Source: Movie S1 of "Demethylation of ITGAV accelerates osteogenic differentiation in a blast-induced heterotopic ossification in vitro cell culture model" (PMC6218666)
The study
The authors expose cultured human mesenchymal cells to a single high-energy shock wave in air, from a compressed air-driven shock tube, to separate the effect of the shock wave from the body's systemic response to blast injury. They study how the cells differentiate afterwards.

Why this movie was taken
It follows human dermal papilla cells (from the base of the hair follicle) live in an Incucyte microscope, ×10 objective, one image every 2 h for 12 days, played at 3 images per second. No fluorescent marker; grey transmitted-light images. In the paper's still images, mineral nodules look bright. Four labelled panels: growth media (top left), growth media + shock wave (top right), osteogenic media (bottom left), osteogenic media + shock wave (bottom right). The shock wave (peak 165 kPa) was given before filming; controls were handled identically without it. Media was replaced after 7 days. Each panel has a day clock and a scale bar, whose value is not legible here.

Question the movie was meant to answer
Does mineral appear in any of the four conditions, and if so when and how much?

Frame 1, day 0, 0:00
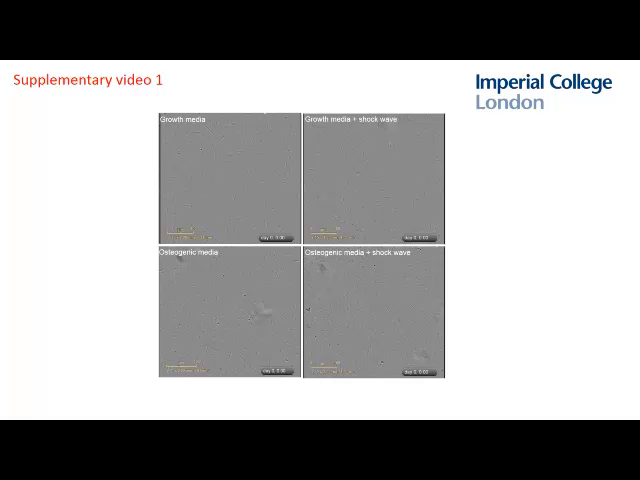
Human dermal papilla cells are mesenchymal cells that normally sit at the base of the hair follicle and signal to its epithelium, but in other work osteogenic medium with ascorbate, dexamethasone and β-glycerophosphate drives them to calcify over 21 days, and they already carry alkaline phosphatase as a signature marker (PMC7277435). Committed cells would lay down a collagen matrix on which calcium phosphate crystals grow, usually over days to weeks. The experiment asks whether one shock wave, with no inflammation, nerves or circulation around the cells, changes that course, either alone or together with osteogenic cues.

At day 0 the cells in all four conditions appear as short, thin, scattered streaks, as expected of flat, attached, spindle-shaped fibroblast-like cells. The two osteogenic fields already hold roughly half again as many visible streaks as the growth-media fields, so a later difference in density between media need not be an effect of treatment; the two osteogenic fields start alike. No condition shows compact bright nodules, so there is no recognisable mineral at the start. The shocked cultures keep a cell layer broadly like that of their controls, which argues against massive detachment, though subtler injury would not show at this resolution. A few dark specks may be rounded or dead cells or debris. The diffuse smudges in both osteogenic cultures are probably out-of-focus material; since they are already there at time zero, they should not be counted as new mineral later.

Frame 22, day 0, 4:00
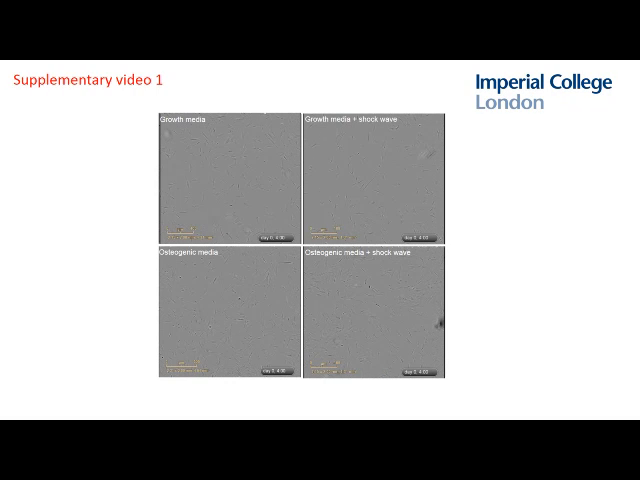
The cells in all four conditions stay attached and spindle-shaped over these first 4 hours, and their outlines read as somewhat longer, clearer streaks than at the start. They may be tightening their adhesions and stretching along actin bundles as they recover from handling, but focus settling as the plate warms could give the same look. Because the shocked cultures change along with their controls, the shock wave is not visibly making cells round up or detach in this window. Slower injury or altered gene expression would not show here.

No culture forms nodules, as expected: cells must first switch on osteogenic genes and build matrix, which in other cultures takes days. The smudges in both osteogenic cultures are gone by 2 hours, which supports the earlier reading that they were loose, out-of-focus material. The new dark body at the edge of the shocked osteogenic culture is probably similar drifting debris or a cell clump, since mineral should stay fixed and grow.

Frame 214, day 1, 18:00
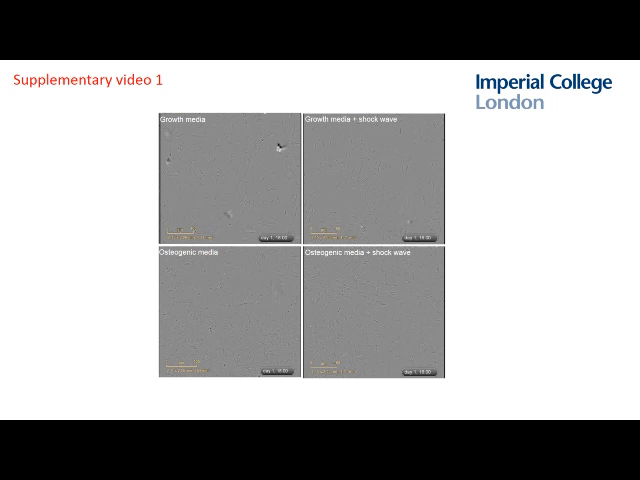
The cells in all four conditions are still living as a flat, spindle-shaped layer at 42 hours, and none has begun visible mineralization. The streaks remain somewhat more closely packed in the osteogenic cultures than in growth media, but they were so at the start, so this is a difference in the fields rather than growth or a shock effect. Isolated small, dark, rounded bodies come and go among the spindles; they could be cells rounding up to divide, dying cells or debris, and images this far apart cannot separate these. No wave of rounding or loss follows the shock, so delayed mass death now looks unlikely too.

The osteogenic cells are probably still changing gene expression and starting to secrete collagen, neither of which shows here. The dark body in the shocked osteogenic culture was gone by 10 hours, which supports debris. The bright-and-dark clump now in unshocked growth media was absent 2 hours earlier, so it is probably drifting material as well, not mineral.

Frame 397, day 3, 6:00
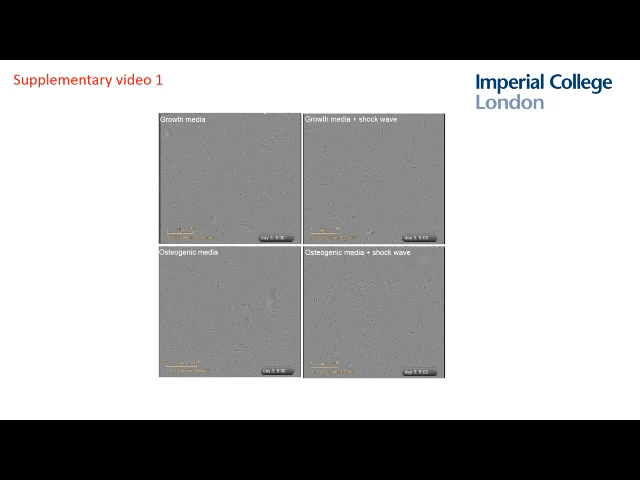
The cells in all four conditions remain an attached, spindle-shaped layer at 78 hours, still without compact, bright mineral nodules. In shocked osteogenic media, patches of the layer look coarser and more finely grained than their surroundings. This texture strengthens gradually from late on day 2, so it is probably more than flicker. Local crowding and overlap of dividing cells, or early pericellular collagen, could produce it, but mineral cannot be inferred from it, and one field cannot tie it to the shock. Collagen build-up and rising alkaline phosphatase would be plausible at this stage, though neither is visible.

The clump in unshocked growth media was gone within 6 hours, supporting drifting debris, and the new smudge in unshocked osteogenic media is probably the same. A small body in shocked growth media has stayed nearly in place since midday on day 2 without clearly growing, so it is more likely an adherent cell clump or debris than a nodule.

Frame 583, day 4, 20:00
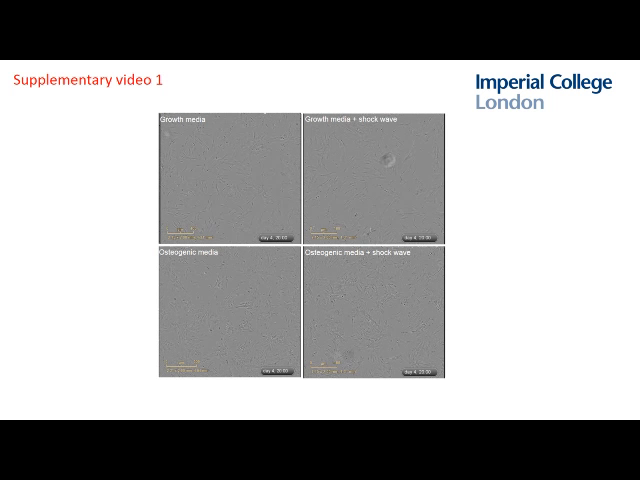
The cells in all four conditions still form a living, spindle-shaped layer at 116 hours, with no fixed, growing nodules. In shocked osteogenic media, the coarse-grained patches seen on day 3 persist in much the same places and are slightly more distinct by the end. That persistence favours a property of the layer itself, probably crowded, overlapping cells with some secreted collagen, over passing debris. Any mineral at this stage would have to be too small to recognise here. Shocked cells in growth media show no matching patches, so the shock alone does not visibly produce this texture.

The large rounded body now over the shocked growth-media cells was absent from that spot 6 hours earlier, far too abrupt for crystals growing on matrix; it is probably floating material. The new smudges in shocked osteogenic media are probably similar, and the one in unshocked osteogenic media cleared within 6 hours. The small body low in shocked growth media varies in contrast without steadily enlarging, which still fits a loosely adherent clump or debris.

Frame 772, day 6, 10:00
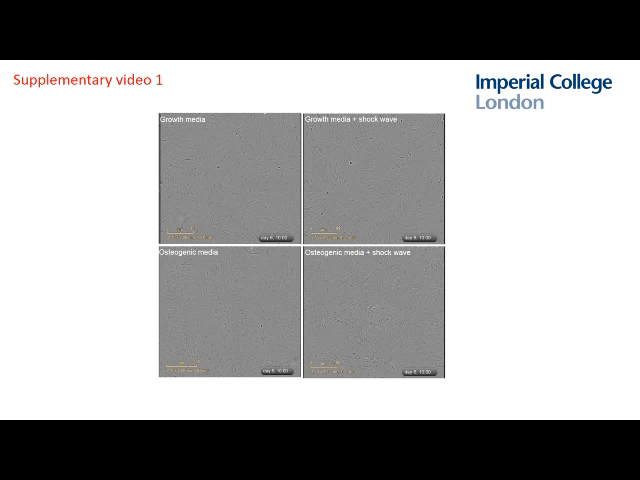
The cells in all four conditions are still an attached, living layer at 154 hours, and no fixed, growing nodule marks the start of mineralization. Between 22:00 on day 5 and 0:00 on day 6 all four fields jump together by about a quarter of their height, as if the plate had been lifted out and put back; feeding is a possible reason. The same cells are therefore seen lower in each view.

In shocked osteogenic media, the coarse texture now lies in the middle and lower parts of the view because of that jump. Once the jump is allowed for, the coarse patches sit on the same stretches of layer as before. That favours a lasting property of those places, probably crowded, overlapping cells with some secreted collagen, though mineral too small to recognise is not excluded.

In the hours after the jump more cells round up, most clearly in shocked growth media, where dark, compact bodies rise from about three to ten or more by 4:00 and keep changing place. Cells rounding to divide, perhaps stimulated by fresh medium, would do this; handling stress is an alternative. Neighbouring spindles in both growth-media cultures also form somewhat clearer parallel, curving streams. Confluent human skin fibroblasts align locally into such swirls (PMC7719137), so contact guidance is probable, though sharper focus could contribute.

The large body over the shocked growth-media cells was gone within 6 hours, supporting floating material. The small body lower in that culture held its place until 22:00 on day 5 and was then carried out of view or washed away, so its loss says nothing about what it was.

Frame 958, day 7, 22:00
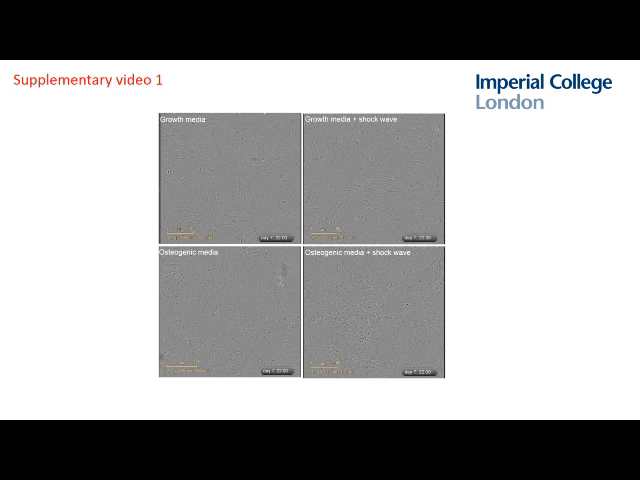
The layer in shocked osteogenic media is slowly changing character: through day 7 its middle and lower part gains a fine grain, over the same stretches that were already coarse on day 6. The gain is modest. The sharp thickening at 22:00 is partly the image, since all four cultures look crisper in it, but the slower trend is probably a real change in the cells or their matrix. Collagen-rich matrix seeded with very small calcium phosphate deposits is one candidate, and the scheduled media change around now would renew phosphate and ascorbate. Crowded, retracting or vesicle-filled cells could look the same, and no compact bright nodule confirms mineral.

Unshocked osteogenic cells show at most a fainter grain low in the field. The rounded cells that had become common in shocked growth media stay frequent until about 16:00 on day 6 and then fall back, as a passing round of division would. Both growth-media cultures keep their aligned spindle streams, so the shock alone still produces nothing comparable; whether it speeds the osteogenic response cannot be judged from one field.

The smudge over unshocked osteogenic cells appears by 10:00 on day 7 and changes shape and place, so it is probably floating material, perhaps stirred up by feeding.

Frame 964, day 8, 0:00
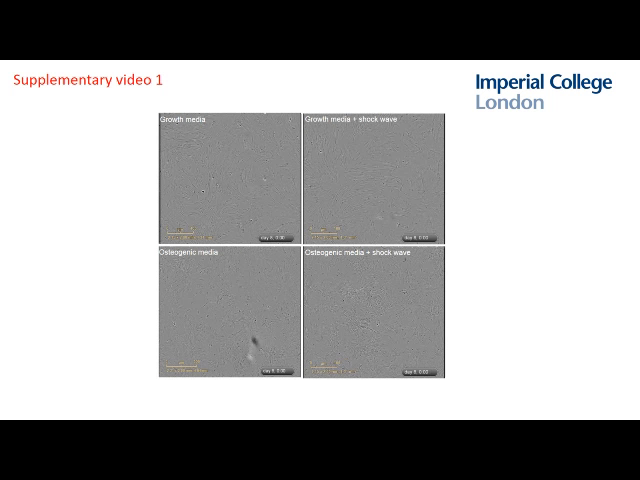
The cells in shocked osteogenic media have not made a recognisable nodule by day 8, and they have kept their grain in place over the last 2 hours. All four fields move together by nearly a tenth of their height between 22:00 and 0:00, so the layer is seen in a new position rather than rearranged. With that allowed for, the finer, brighter patch now in the upper middle and the coarser one below it lie on the same stretches of layer as the broad grain at 22:00. The grain looks fainter overall, which is probably focus or image sharpness, because calcium phosphate crystals would not dissolve that fast in culture medium. It could be crowded cells, collagen-rich matrix or very early mineral. It passes the test of fixed position so far; growth would be needed to favour mineral.

The unshocked osteogenic layer shows no comparable patch, and its smudge has jumped much further than the field moved, confirming floating material. Both growth-media cultures keep their spindle streams. The small bodies that have appeared or shifted over them are probably loose or rounded cells or debris, not mineral.

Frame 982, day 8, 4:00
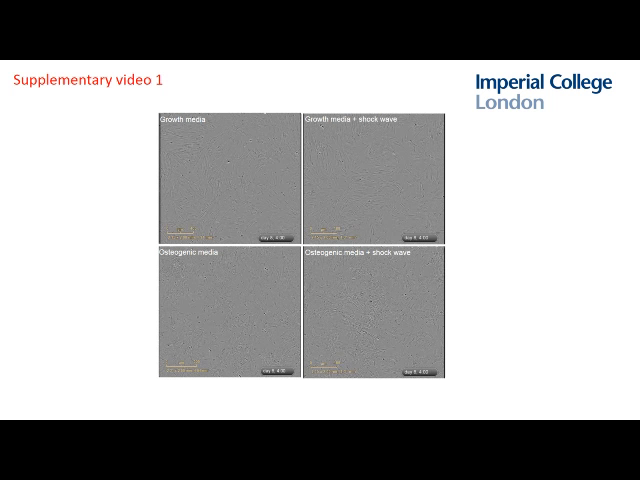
The cells in all four conditions remain a continuous, attached layer, and none makes a recognisable nodule over these 4 hours. In shocked osteogenic media, the fine bright patch in the upper middle stays with the cells beneath it: all four fields slide partway back together by 2:00, and the patch and the coarser grain below it move with them, then hold still to 4:00. The grain therefore belongs to the layer and is anchored over hours, which argues against passing surface relief. Position alone does not identify it. A crowded or collagen-rich area fits best, and tiny deposits within it cannot be confirmed or excluded, because nothing in it clearly grows.

The floating material over unshocked osteogenic cells is gone by 2:00, leaving an intact layer beneath. Both growth-media cultures keep their spindle streams, and the small bodies over them again shift or vanish, as loose or rounded cells or debris would.

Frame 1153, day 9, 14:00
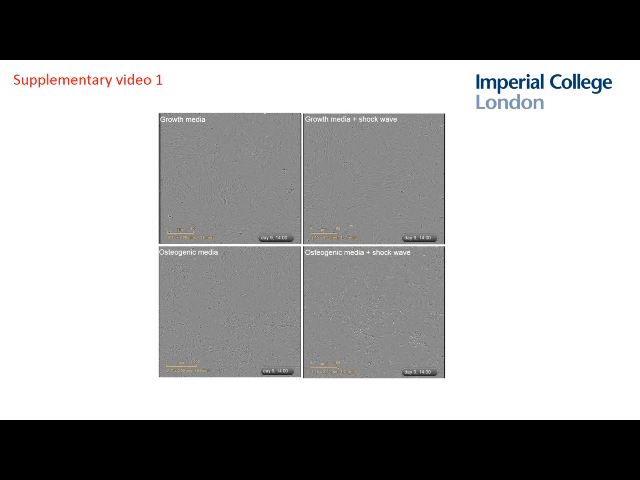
The cells in shocked osteogenic media now show the first good candidate for mineral. On day 9, small dark specks build up through the middle and lower layer between about 6:00 and 12:00, and by 14:00 many small, bright points stand in broadly the same places, with a denser cluster low on one side. About four in ten of the strongest specks coincide with bright points, against one in ten by chance, so a focus change has probably reversed the contrast of the same structures. The build-up itself is therefore gradual, taking six hours or more on top of grain that had been thickening since day 8. If they are mineral, a plausible sequence is that alkaline phosphatase on matrix vesicles had been removing pyrophosphate, an inhibitor of crystal growth, until calcium phosphate formed there and spread along collagen, as in bone-forming cells (PMC8069967). Retracting, rounded or dying cells could also look dark and then bright; fixed position and further growth will decide.

Unshocked osteogenic cells develop a coarser grain low in their layer but no comparable specks or bright points. Both growth-media cultures keep aligned spindles, so the shock alone still produces no visible mineral. One field cannot establish that it hastens the osteogenic response.

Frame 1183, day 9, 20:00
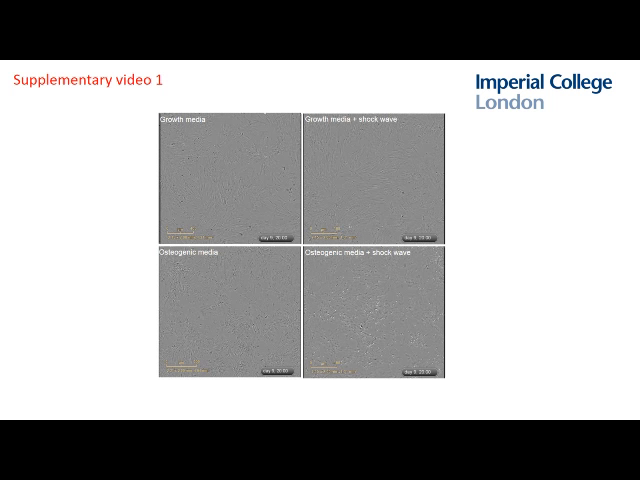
The cells in shocked osteogenic media keep their bright points for 6 hours after the contrast change, which modestly strengthens the case for early mineral. The points dim at 16:00 but recover in the same broad central region, forming a branching band by 20:00; crystals would not dissolve and regrow so quickly, so focus probably explains the dip. The band follows the stretch of layer that was already coarse-grained on days 6 to 8. That would fit calcium phosphate nucleating where crowded cells have laid down most collagen. The cluster low on one side dims and recovers too, with about as many points at 20:00 as at 14:00. About four in ten of the strongest points are found again in place after 6 hours, so many persist, though rounded or dying cells fixed in strained parts of the layer could look similar. The grainy patch at the upper edge, present since day 8, is also holding its place.

Unshocked osteogenic cells remain grainy, with no comparable band of bright points. Both growth-media cultures keep their spindle streams without mineral-like points building up.

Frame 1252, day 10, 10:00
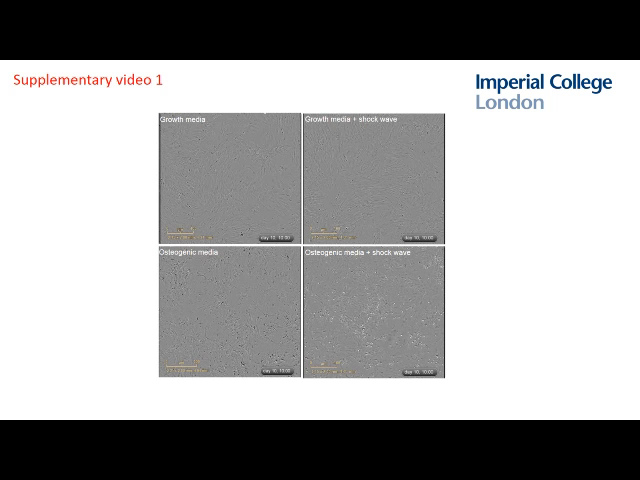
The cells in shocked osteogenic media are now holding their bright points in place, which strengthens the case that mineral is accumulating. Over 14 hours the central branching band, the cluster low on one side and the grainy patch at the upper edge all keep their positions, while the points grow brighter and about a third more become visible. Deposits anchored in collagen would behave this way, whereas loose debris would drift. Most of the gain comes by 2:00 on day 10, and no large nodule has formed, so clustered rounded or dying cells are not excluded.

The unshocked osteogenic cells are now changing too: from about 2:00 on day 10, dark specks build up in the upper and lower parts of their layer and are densest by 10:00. This repeats the dark stage that the shocked culture passed through between about 6:00 and 12:00 on day 9, so the two can be compared in like contrast, and the unshocked culture follows about 20 hours behind. The specks could be early deposits that look dark at this focus, or retracting or dying cells. Either way the shocked culture is ahead rather than unique in this pair of fields.

Both growth-media cultures keep smooth spindle streams, so osteogenic media, not the shock alone, accompanies these changes.

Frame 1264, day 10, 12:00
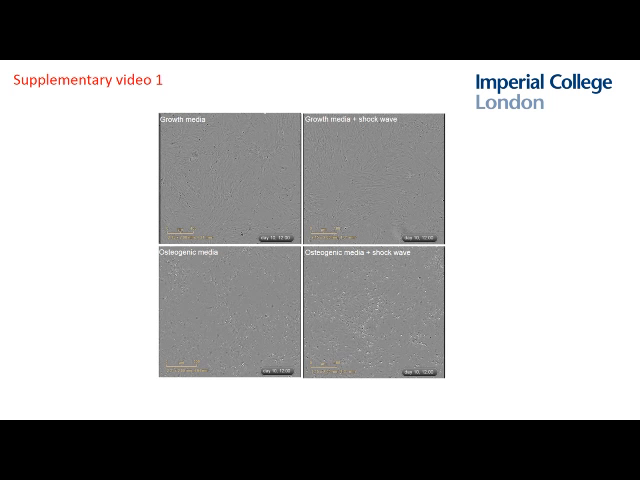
The unshocked osteogenic cells now appear to carry the same kind of small, highly refractile bodies as the shocked culture. The dark specks in the upper corner and lower part of their layer have become bright points by 12:00, within 2 hours and in broadly the same places. Neither crystals nor cells would be replaced so neatly in that time, so a focus change has probably reversed the contrast of the same structures. This favours the earlier suggestion that the dark specks were early deposits seen at a different focus. However, rounded or dying cells also refract strongly and could flip in the same way, so mineral is not proven.

The shocked osteogenic cells keep their central band, low side cluster and upper-edge patch, and their points remain brighter and more clustered. If these are calcium phosphate, both osteogenic cultures are probably mineralizing, with the shocked one ahead in this field.

Both growth-media cultures keep their spindle streams without such points; the new smudge low over the shocked one is probably floating material.

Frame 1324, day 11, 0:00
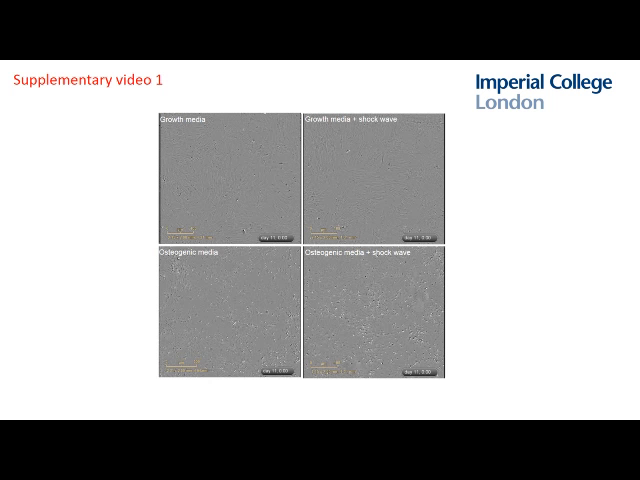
The unshocked osteogenic cells are narrowing the gap with the shocked culture: their visible refractile points rise by roughly a third, from under ninety to well over a hundred, by late day 10, and the cluster in their upper corner holds its place. On the way their points turn dark again at 18:00 and bright again by 20:00, a reversible focus change over persisting bodies rather than loss and regrowth. This points to a slower or later version of the same process rather than one unique to shocked cells.

The shocked osteogenic cells keep their central band and low side cluster for another 12 hours with only a small further gain; the band looks dimmer at 0:00, probably from focus. If the points are mineral, calcium phosphate is spread over many small sites rather than a few large nodules. Dying cells might be expected to detach and leave gaps; none is visible, which modestly favours matrix-anchored deposits. The new smudge is probably floating material.

Both growth-media cultures keep their spindle layer with only sparse, shifting bodies, so the shock without osteogenic media still produces no mineral-like build-up.

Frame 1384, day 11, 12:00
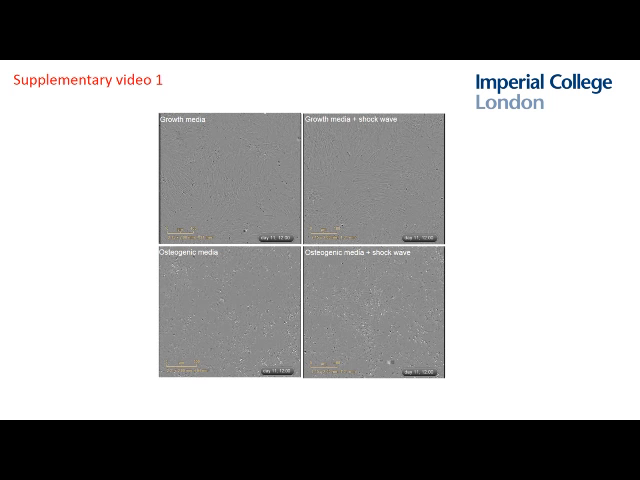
The cells in both osteogenic cultures keep their small refractile bodies for another 12 hours, but visible build-up has slowed or stalled. In the shocked culture, the points still centre on the band running down the middle of the layer, and the low side cluster stays in place with about the same number and brightness of points, apart from one image at 8:00 in which the whole layer is dim. All four fields moved up slightly together at 0:00, so the bodies have kept their place on the layer. That suits deposits fixed in matrix, though attached, rounded cells could persist too.

Unshocked osteogenic cells hold their upper-corner cluster and lower points, and the two cultures now look similar in density while both are in bright contrast. That fits an earlier onset in the shocked field better than a lasting difference in amount.

Both growth-media cultures keep their spindle streams. A small grainy patch recurs near one side of the shocked one; it is probably crowded cells, but it needs the same persistence test. The smudges over shocked osteogenic cells move or vanish, as floating material would.

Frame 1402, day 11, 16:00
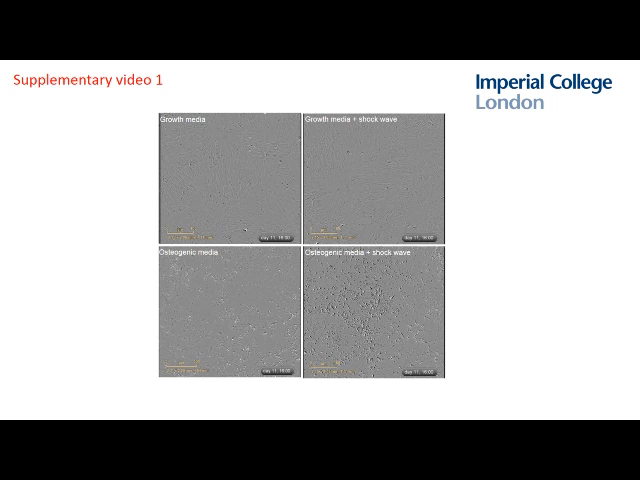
The shocked osteogenic cells probably keep the same small bodies rather than making a sudden burst of mineral. At 14:00 their points are still bright along the central band; by 16:00 those in the central, upper and one lateral part of the layer look dark, while the opposite side stays bright. Because the dark bodies trace the same band, a focus change is the likeliest cause, as in the unshocked culture on day 10. The other three cultures do not flip, so the change belongs to this culture's layer or focus, not to the whole plate. The uneven flip suggests the layer now sits at different heights, perhaps through tilt or contraction of its collagen-rich matrix. Mass rounding or death within 2 hours could also darken cells, but no gaps open.

The dark view shows several times as many sharply edged bodies as the bright view, so this contrast reveals bodies that the other one hides. It cannot be set against the unshocked osteogenic cells, which keep their bright points with little change, to claim that the shocked culture holds more.

The grainy patch in shocked growth media fades by 16:00, failing its persistence test; neither growth-media culture builds up mineral-like bodies.

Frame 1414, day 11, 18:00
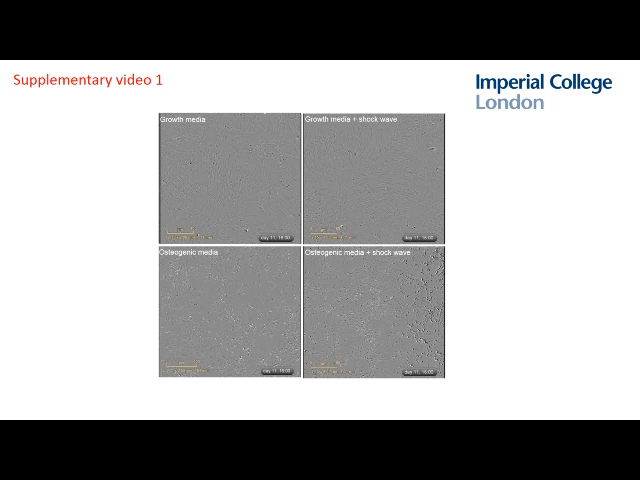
The shocked osteogenic cells have neither died en masse nor lost their deposits: the central bodies that looked dark at 16:00 are faint bright points along the same band by 18:00, while those on the opposite side have gone from bright to dark. Cells could not round up and recover, nor crystals dissolve and reform, in such a matched swap within 2 hours, so the focus explanation is now much stronger. Because the two regions changed in opposite directions, a fixed relief from matrix contraction, which I suggested last time, fits less well than a change in tilt or a local flexing of the layer.

The darkened side shows bodies strung along branching lines, perhaps following crowded cells and their collagen. They could be small calcium phosphate deposits or refractile cells; contrast cannot measure their amount.

Unshocked osteogenic cells keep their scattered bright points. Both growth-media cultures keep spindle layers without such build-up.

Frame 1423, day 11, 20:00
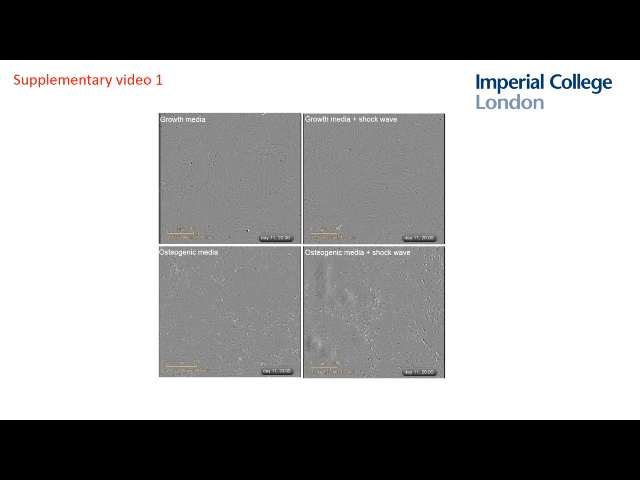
The shocked osteogenic cells have kept their small bodies through another reversal of contrast. The bodies along one side, dark at 18:00, are mostly bright or mixed points by 20:00, some still in the same strings, while the central band has brightened again. Cells dying en masse would not recover in 2 hours, and crystals would not dissolve and regrow, so changing focus across the layer remains the best explanation, and brightness here cannot be read as new mineral.

What is informative is position: the central band has now held its place for about two days. That suits calcium phosphate anchored in collagen along crowded cells, though attached, rounded cells could also persist and refract this way. The smudges new since 18:00 are probably floating material.

Unshocked osteogenic cells keep their scattered points without clear growth. Both growth-media cultures keep their spindle streams; a small body at the edge of the shocked one is gone, as loose material would be, so shock alone still yields no mineral-like build-up.

